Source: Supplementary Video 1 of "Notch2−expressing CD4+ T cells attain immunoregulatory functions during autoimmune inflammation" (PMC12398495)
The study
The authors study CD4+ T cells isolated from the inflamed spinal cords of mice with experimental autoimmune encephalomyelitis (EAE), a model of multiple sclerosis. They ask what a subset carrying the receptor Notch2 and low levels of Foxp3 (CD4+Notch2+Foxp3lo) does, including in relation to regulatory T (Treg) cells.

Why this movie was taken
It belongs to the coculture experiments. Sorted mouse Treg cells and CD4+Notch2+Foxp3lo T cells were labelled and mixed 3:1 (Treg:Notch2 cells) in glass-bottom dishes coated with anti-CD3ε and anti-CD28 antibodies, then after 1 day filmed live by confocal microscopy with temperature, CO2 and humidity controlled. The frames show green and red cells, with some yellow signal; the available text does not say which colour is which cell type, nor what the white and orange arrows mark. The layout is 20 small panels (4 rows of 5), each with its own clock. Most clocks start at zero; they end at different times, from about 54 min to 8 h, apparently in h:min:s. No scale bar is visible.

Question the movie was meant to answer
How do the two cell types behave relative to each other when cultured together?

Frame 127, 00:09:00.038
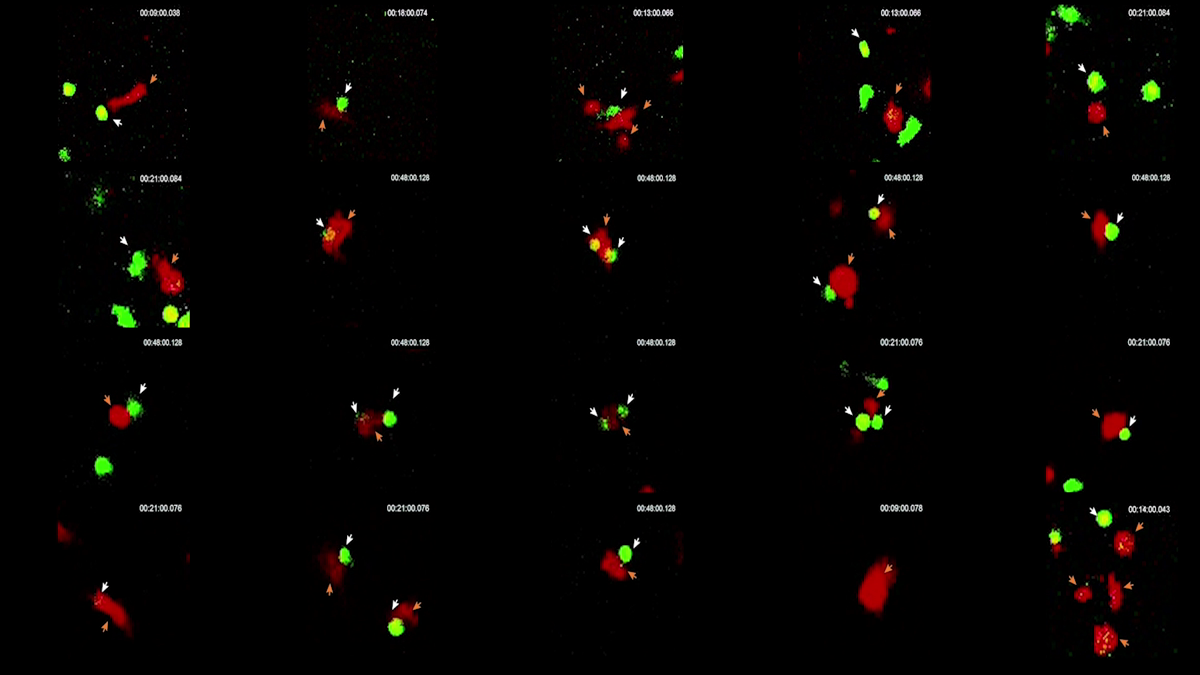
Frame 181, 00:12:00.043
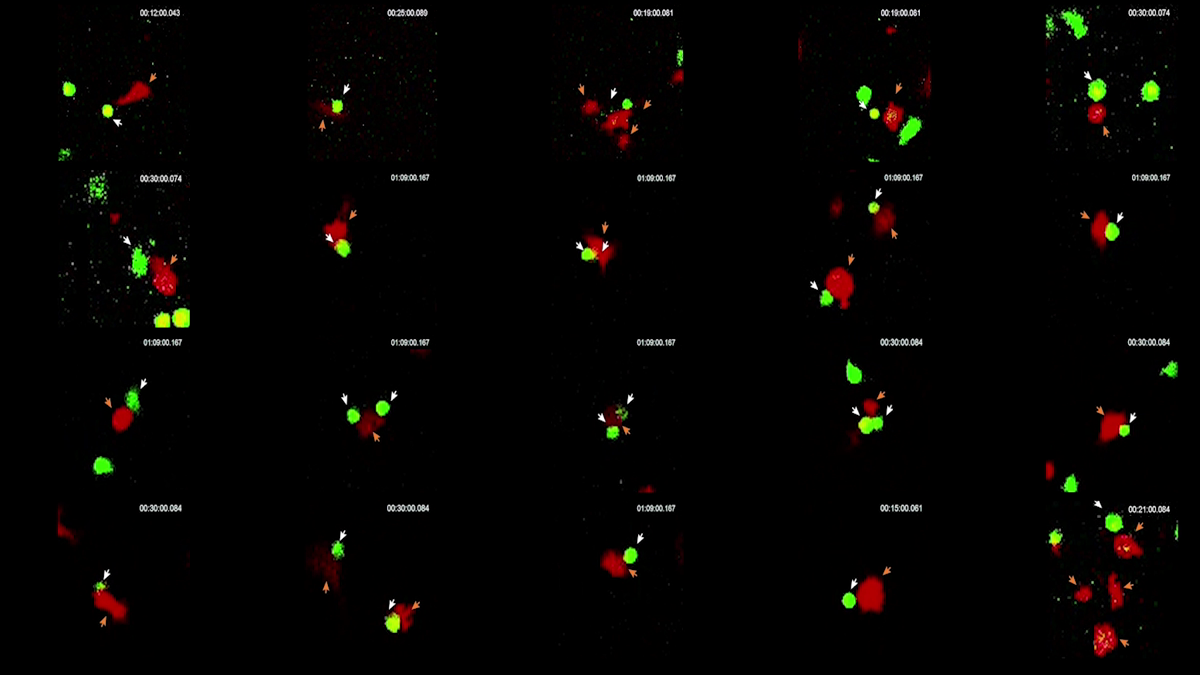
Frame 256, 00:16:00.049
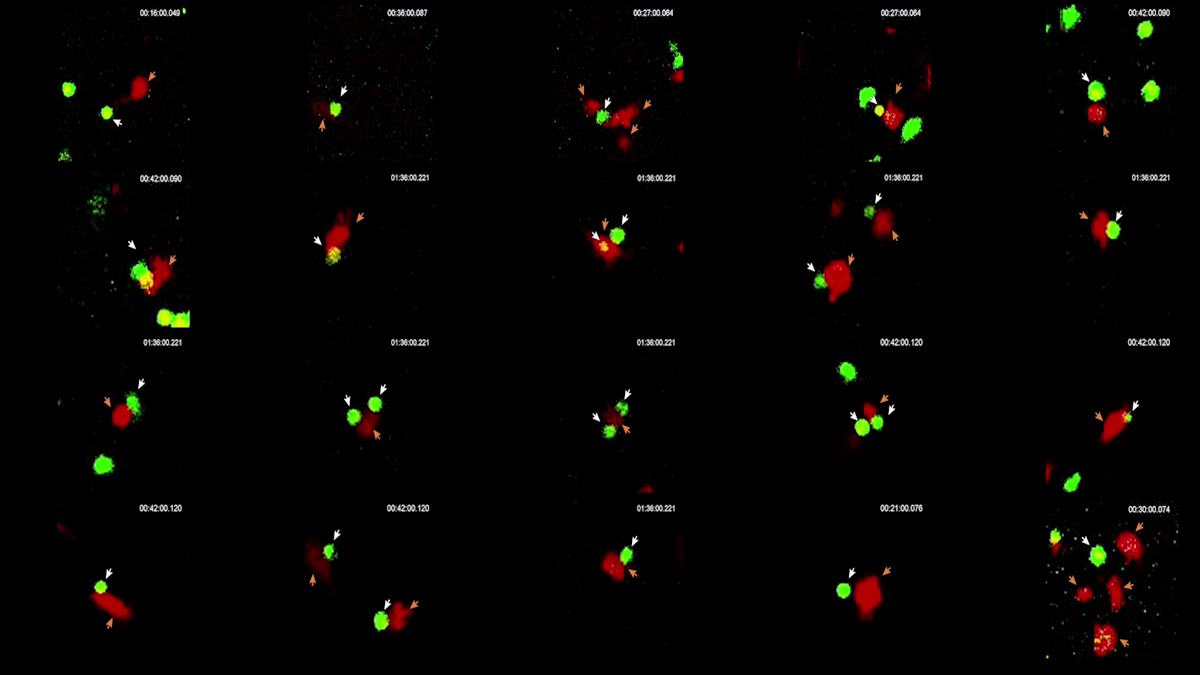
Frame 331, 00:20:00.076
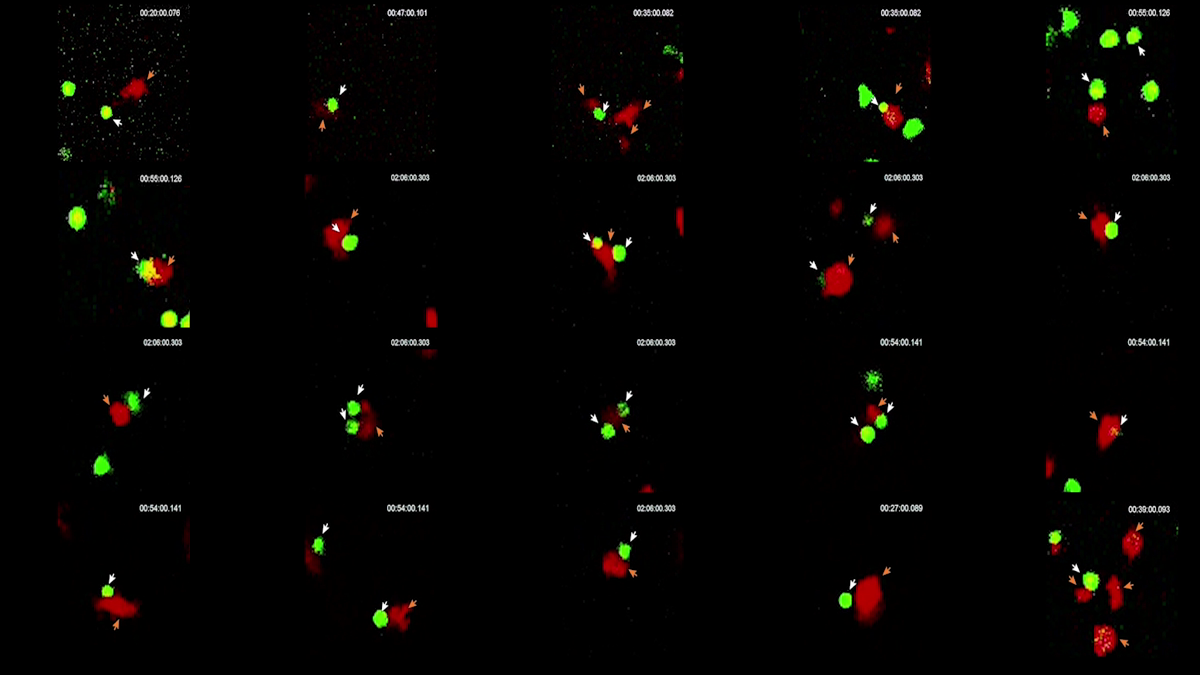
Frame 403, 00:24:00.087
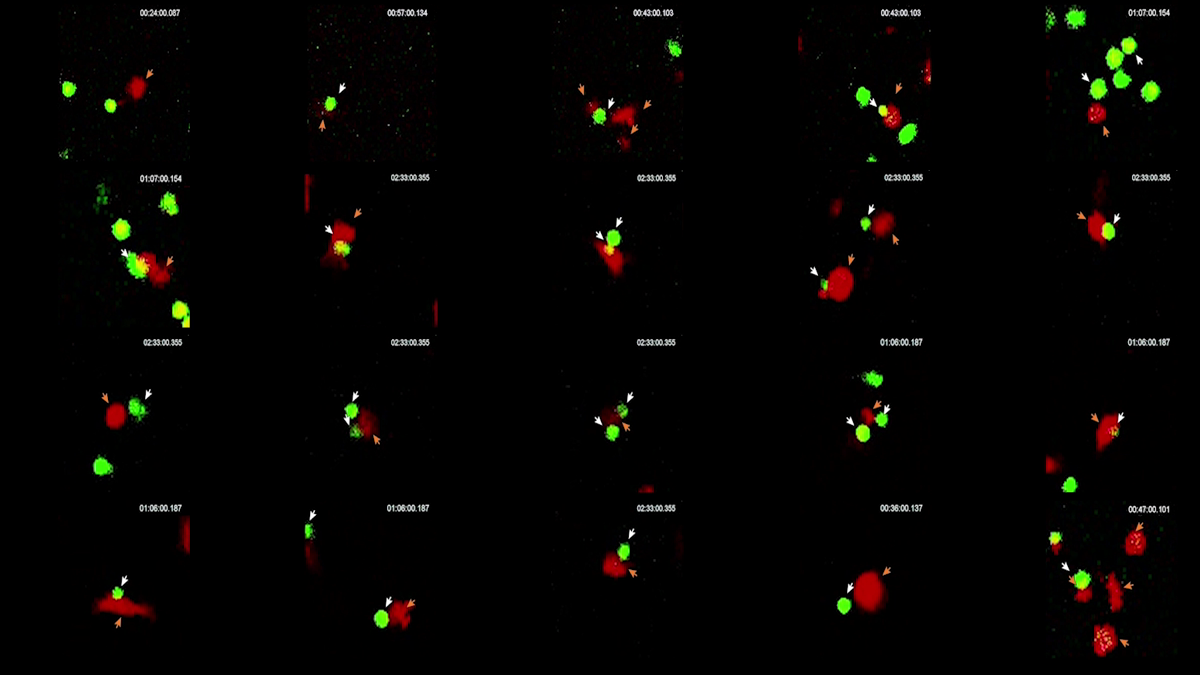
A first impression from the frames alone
The same small cell disappears and re-emerges repeatedly in one pair, sometimes staying hidden or reduced to specks for 20-40 min. Seen in frames: the small cell is almost lost at about 21 min, bright by 42 min, reduced or gone from about 1 h 21 to 1 h 39 min, bright at 2 h 06 min, nearly lost at 2 h 09 min, reduced to specks for much of 2 h 48 to 3 h 27 min, then bright at 3 h 30 min. Most other submerged cells return within one or two time points. Inference: recurrent burial in one pair suggests a pair-specific geometry, such as a small cell under a spread partner, or repeated cell-in-cell entry and release. Simple drift through focus would be expected to affect neighbours in the same panel too. The notes treat the episodes as separate candidates for damage and do not treat recurrence as a property of this pair.

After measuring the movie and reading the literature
A small cell repeatedly dims beside its partner
A green-labelled regulatory T cell stays next to the same red T cell for three and a half hours while its image fades and recovers many times, most likely because it slips above or below the thin slice being imaged, often at its partner's edge; without depth images, entry into the partner cannot be ruled out.

No depth series, membrane label or quencher exists for this pair, so whether the Treg goes under, over or inside its partner is untested. What follows concerns one pair.

The fading is real. In row 4 panel 1 a green Treg (key in Fig. 5B) stays beside one red CD4+Notch2+Foxp3lo cell for 3.5 h. Green signal was below 20% of its 90th percentile at 25 of 71 time points, in 14 episodes, and near full at 0:33-1:12, 2:06, 2:15-2:21 and 3:30. The first reader's times hold, but the long hidden spells are clusters of losses no longer than three samples, within windows of reduced signal at 1:18-1:42 and 2:42-3:27. There is no rhythm.

It is local to pairs but not special to this one. Row 3 panel 5, on the same clock, is low at 18 of 71 points, once for eight samples. Row 4 panel 2 and row 3 panel 4, also on that clock, are never low. The losses are not synchronous across panels, which argues against field-wide drift if identical time stamps mean one acquisition. Drift at this position alone remains possible.

Position cuts both ways. Going through all 25 low frames by eye, the specks are clearly off the red cell in 4, at its edge in 11, over it in 9 and unseen in 1. The 4 show that enclosure is not needed for the Treg to dim. The other 20 with visible signal show that dimming usually happens at or over the partner, and signal falls with closeness (rho 0.72). That goes against simple fading beside a bystander and favours slipping over or under the partner's edge. It also leaves some room for entry. Automatic location measures failed their positive control in every version, so the relation is weak evidence.

I still prefer movement out of the imaged plane, about 80%. A green cell enclosed at the imaged level should stay green within a gap in the red, whereas the green goes and the red looks filled (inference, with red display-capped). The paper's fixed pair overlaps in depth. Return to full brightness opposes death or dye loss. Repeated entry and release gets about 8%.

The source passages and Fig. 5 report direct interaction only. The nearest work opened, T cell engulfment by hepatocytes, proves enclosure with z-series and dye exclusion. What is left here is a caution: single-plane fading should not be read as engulfment. Interest is low.

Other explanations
Repeated cell-in-cell entry and release, about 8%: for, 9 of 25 low frames have specks over red, and brightness falls with closeness. Against, 4 of 25 clearly off red, many changes within one 3-min step (29 of 70 steps change 3-fold or more), red body appears filled. Untested.
Focus drift, about 5%: field-wide drift is opposed by steady same-clock panels, if identical millisecond stamps mean one acquisition. Drift at this position alone is not excluded; the panel has only red edge cells as neighbours.
Damage, bleaching or leakage, about 5%: opposed by return to 33,250 at 2:15 and 20,304 at 3:30; lower signal in the last hour could include some loss.
Swap of green cells, about 2%: 3-min gaps leave identity unproved.

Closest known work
Nearest opened: PMC7057271 (passages), hepatocytes engulf live CD4+ T cells, including Treg; enclosure shown by z-series and dye exclusion, lasting over 22 h. Differs: other host cell, long stay, and proof that is absent here. Left as new: only an undocumented single-plane flicker of one T cell pair.
PMC12398495 (opened): source; reports contact only.
PMC7563411 (opened, passages): entosis review; inner cells may escape alive. Same idea of release, different cells, enclosure established.
PMC8534218 (opened, passages): review of cell-in-cell forms, including leukocyte emperipolesis; no repeated cycles between two T cells in the passages.
PMC3767606 (opened, passages): Treg cells briefly arrest and swarm around dendritic cells; similar restless contact, different partner.
Searches showed no title or opening on cyclic entry between T cells.

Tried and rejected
Automatic fraction of green outside the red footprint, four versions: all rejected. The last gave 14 of 23 located low frames mostly outside, but also 12 of 18 for row 3 panel 5, where specks visibly sit over or at red, so the positive control failed again. Only the by-eye count of all 25 low frames is used; it is unblinded and edge cases are a judgement.
Correction: frames 613, 1117 and 1135, cited before as dim and off red, are partly dim (23-34%), not low; only frame 775 of those is low.
Partner shape: rho with red area 0.37 (p 0.03) overall, 0.07 (p 0.67) after 1:18; aspect 0.18 (p 0.68). The overall link is nominal and comes with the one long bright spell; a small shape effect is not excluded.
Row 3 panel 5 against this pair: rho -0.24, shift p 0.09; -0.18, p 0.13: weakly opposite, not synchronous.
Periodicity: none. First green threshold missed faint specks and was replaced.

